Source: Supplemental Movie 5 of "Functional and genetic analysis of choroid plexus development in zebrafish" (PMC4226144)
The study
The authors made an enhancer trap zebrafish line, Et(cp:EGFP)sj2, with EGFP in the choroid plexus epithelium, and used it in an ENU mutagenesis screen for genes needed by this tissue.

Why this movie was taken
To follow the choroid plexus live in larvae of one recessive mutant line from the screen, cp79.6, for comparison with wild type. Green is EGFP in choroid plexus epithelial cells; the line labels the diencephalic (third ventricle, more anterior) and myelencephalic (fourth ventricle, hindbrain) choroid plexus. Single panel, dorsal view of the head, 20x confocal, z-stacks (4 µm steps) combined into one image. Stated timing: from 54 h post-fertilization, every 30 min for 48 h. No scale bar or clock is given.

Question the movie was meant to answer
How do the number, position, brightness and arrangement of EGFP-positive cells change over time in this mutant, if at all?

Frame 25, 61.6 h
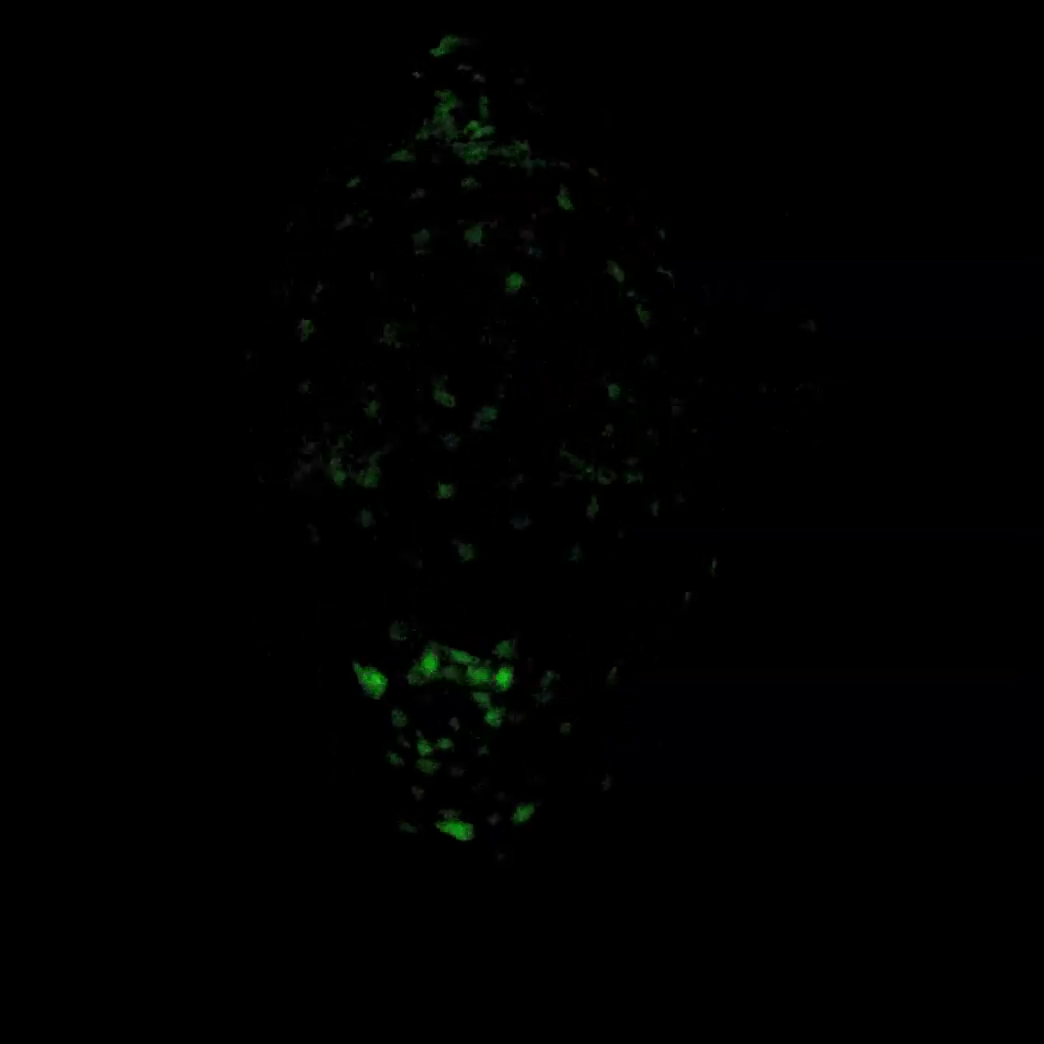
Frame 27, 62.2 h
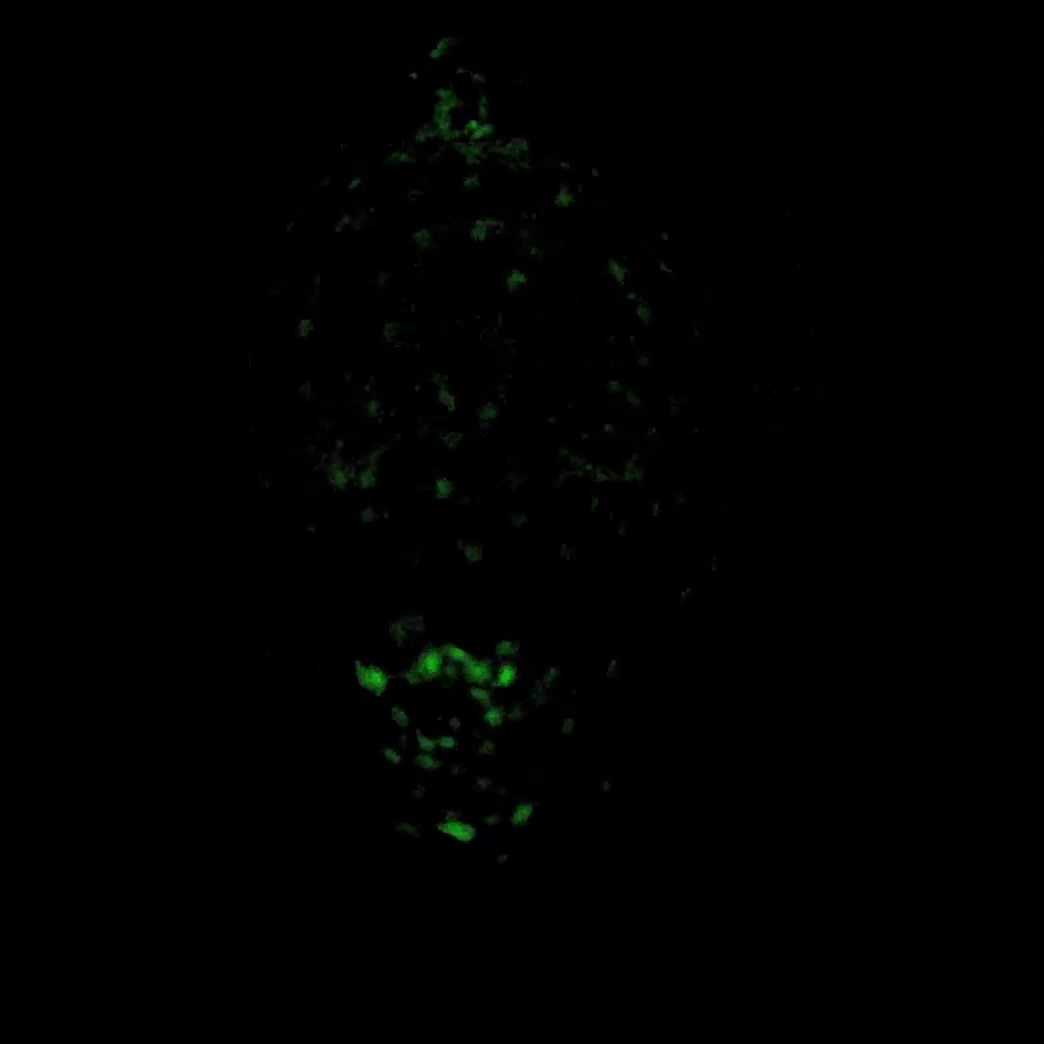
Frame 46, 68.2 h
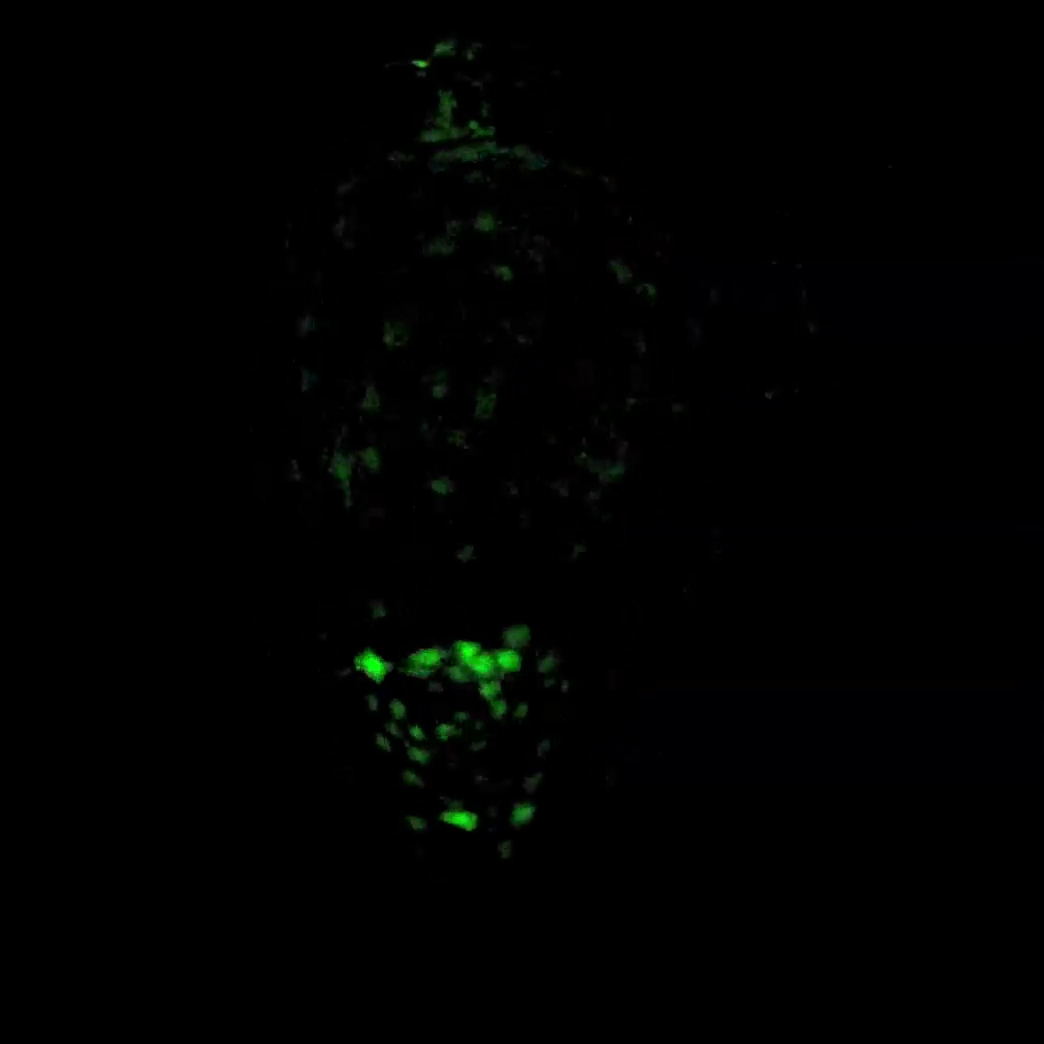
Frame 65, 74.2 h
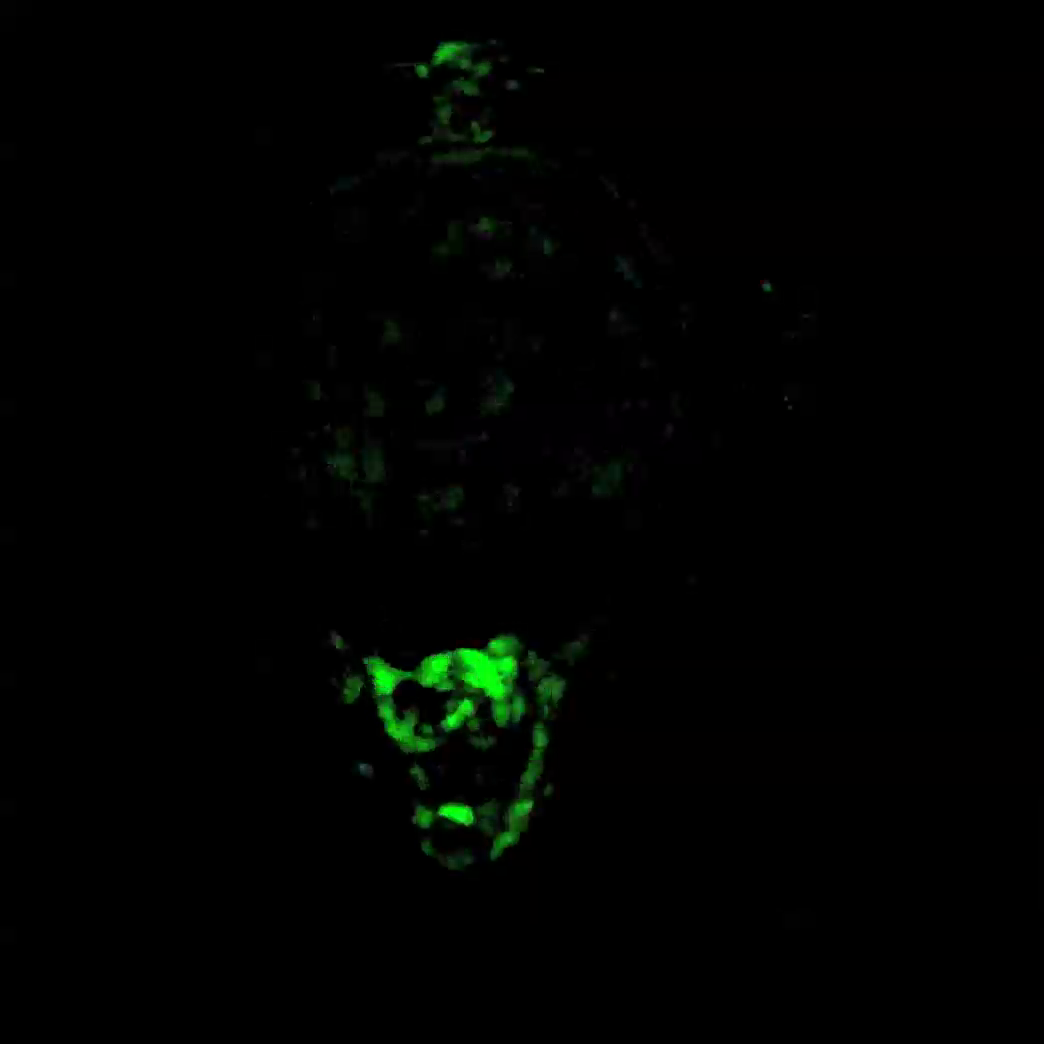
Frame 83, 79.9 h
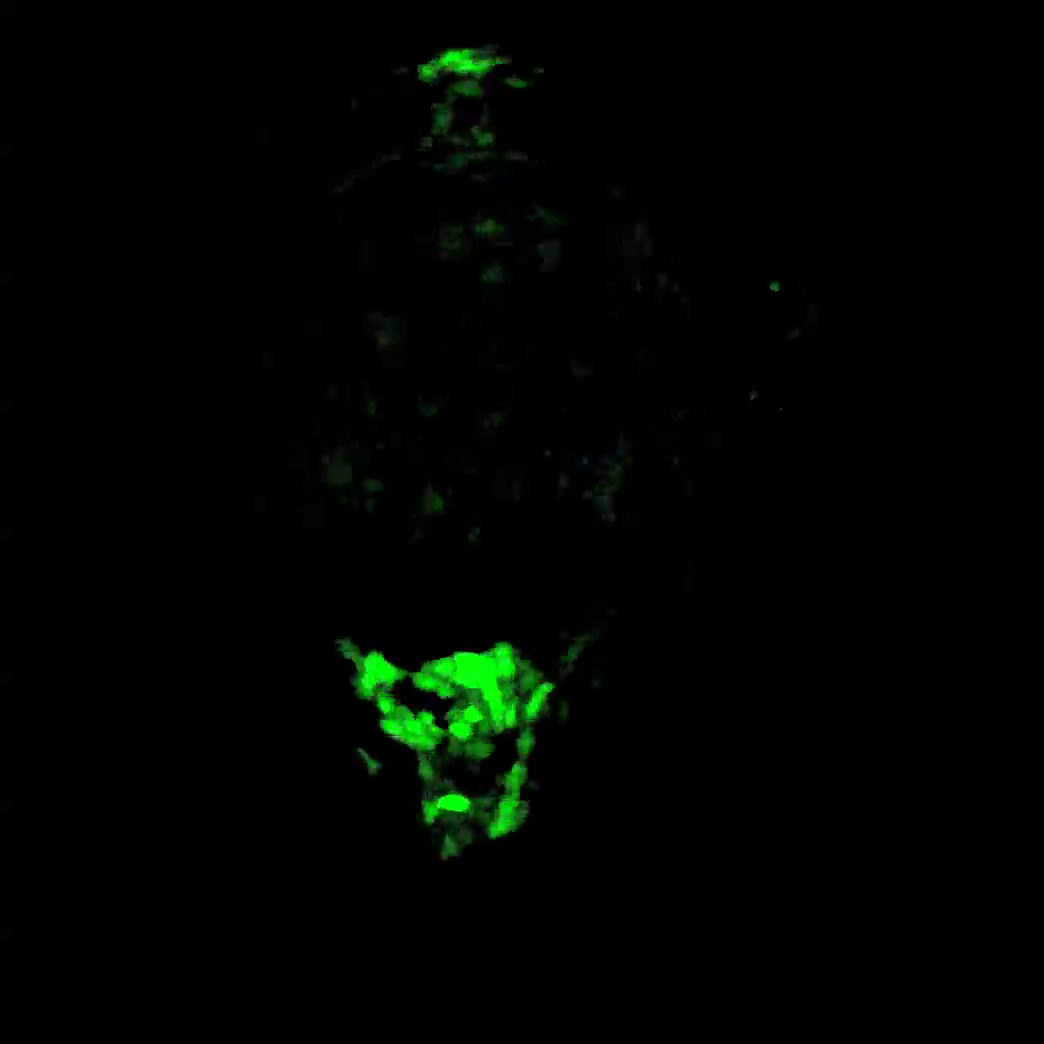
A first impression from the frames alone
Plexus cells appear to connect through long processes before the sheet converges. Frames: the separate left flank cell shows a faint inward strand by about 62-63 h. It gains a thick bridge to the arch by about 73-74 h, although the two bodies hardly approach. Net shortening and narrowing of the whole sheet come later, from about 75 h. Established: epithelia can form when separate cells make adhesive contacts that later carry tension. Inference: the hindbrain plexus may first build a sparse network across the ventricle roof and then tighten it, rather than gathering free migrating cells. Rising EGFP could instead be revealing a process or an intervening dim cell that was already there, and traction is not shown.

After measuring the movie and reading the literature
Early link between two cells, cause untested
In one mutant zebrafish larva, one pair of choroid plexus cells is joined by a faint green strand about ten hours before the tissue shortens, but the movie cannot tell a cell extension from a dim neighbour lighting up, and a sheet that later coalesces was already described in 2008.

The tests that would decide this, a membrane and nuclear label, a junction marker and cutting with recoil, cannot be run on this movie. So whether the strand is a process, and whether it pulls, is untested.

What is seen: the zebrafish hindbrain plexus starts as scattered labelled cells and becomes a compact cluster. In this cp79.6 larva the gap between the left flank cell and the arch is almost black at 60-62 h. From 62.5 h a thin line crosses it, in that direction only. It nearly fades at 65-66.5 h, returns, and is a thick bridge by 73 h, while the bodies stay about 57 px apart. Flank to caudal cell distance holds at 165-185 px to 73.0 h, then falls to 153 px at 74.5 h and 119 px at 94 h. Shortening thus starts with the thick bridge, not after it, and overall width does not clearly narrow.

How general is it? Of 37 cell pairs with dark gaps at 61.5 h, 6 had bright gaps by 72.5 h and 2 of those kept their distance. The flank-arch pair was the earliest, so the early link is 1 of 37, not a network.

Rising reporter is my preferred account. Dim cells brighten more than bright ones: a median 5.0-fold (n=5) against 1.6-fold (n=11) from 63 to 72.5 h. The bridge rises 7.6-fold, slightly above every dim cell, and 3.8-fold from 68 to 73 h, inside their range. The right flank chain fills in as separate dim bodies light up nearly in place. Against this account, the flank-arch gap lights up before the others, the strand is thin, and no body is resolved in it. A focus change is also possible, because onset falls at the end of a slow drift. A process stays possible at about one in four.

Tension has no support: the bridged pair does not draw closer as the sheet shortens. Other movies are mixed, one fish each. In wild type, patches join by 63 h and length falls from 158 px at 66 h to 121 px at 78 h. In cp140.2 length falls from 149 to 127 px by 75 h and then rises again. In cp151.2 patches join by 69 h and width stays near 300 px. Joining at a fixed threshold follows brightness as well as contact.

The source paper already says cells gain EGFP as they coalesce; its Figures 1, 6 and 7 show no stage between 60 and 75 h in this mutant. The nearest paper, from 2008, describes a roof sheet that later coalesces. What is left is one strand in one fish.

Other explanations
1. A cell process from F or A bridges the gap (about 25%). For: sudden onset, thin, only towards A, bodies stationary, earlier than any other gap. Against: no advancing tip caught at 30 min steps; nearly fades at 65-66.5 h; no membrane label.
2. The link carries tension that tightens the sheet (under 5%, within rival 1). Untested. Against: F-A does not shorten while F to caudal cell falls from 174 px (71.5 h) to 141 px (84 h); in cp151.2 patches join by 69 h but width stays 282-310 px.
3. Display, projection, focus or compression effect (about 15%). For: zero clipping, depth projection, onset at the end of a drift. Against: directed and present for most of 25 distinct images. It could set the onset time but not explain the thick bridge, since field shift stays under 1 px at 70-76 h.
4. Free cells migrating together. Against for this pair only: F-A nearly constant. Against this dismissal: several other pairs do approach, e.g. 41 to 30 px and 47 to 36 px by 72.5 h, so migration elsewhere is not excluded.

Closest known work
PMC2525818 (Garcia-Lecea 2008; opened) is nearest. Same: live imaging of the zebrafish hindbrain plexus; GFP cells form a roof sheet by 36 h, move little relative to each other at 36-48 h, then coalesce from 48 h on; sections at 72 h show a monolayer of oval cells. Differs: another enhancer-trap line; it also reports active movement in the third phase; the passages read describe no strand between two separate cells. Left as new: only the time course of one strand in one mutant larva.
PMC2528000 (Bill 2008; opened). Same: diffuse cells coalesce to the midline by 4-5 dpf; some plexus cells lack GFP. Differs: described as migration; no contact order in the passages read.
PMC4231874 (review 2014; opened). Same phases, no measurement of links.
PMC4226144 (source; opened). Brightening while coalescing.

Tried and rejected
Halo of the bright cell: rejected by direction test. Field movement making the thick bridge: shift under 1 px at 70-76 h. Irregular clock: rejected. Proportional brightening of A: does not fit, about 1.5-fold against 7-fold. First bridge-versus-cell comparison used different smoothing; repeated with the same smoothing, 7.6 and 3.8-fold. Peak counts after 76 h: false peaks from saturation. Fixed-threshold extents: brightness-dependent, and in wild type later polluted by trunk spots. Wild-type cell tracking not done; cells too crowded.

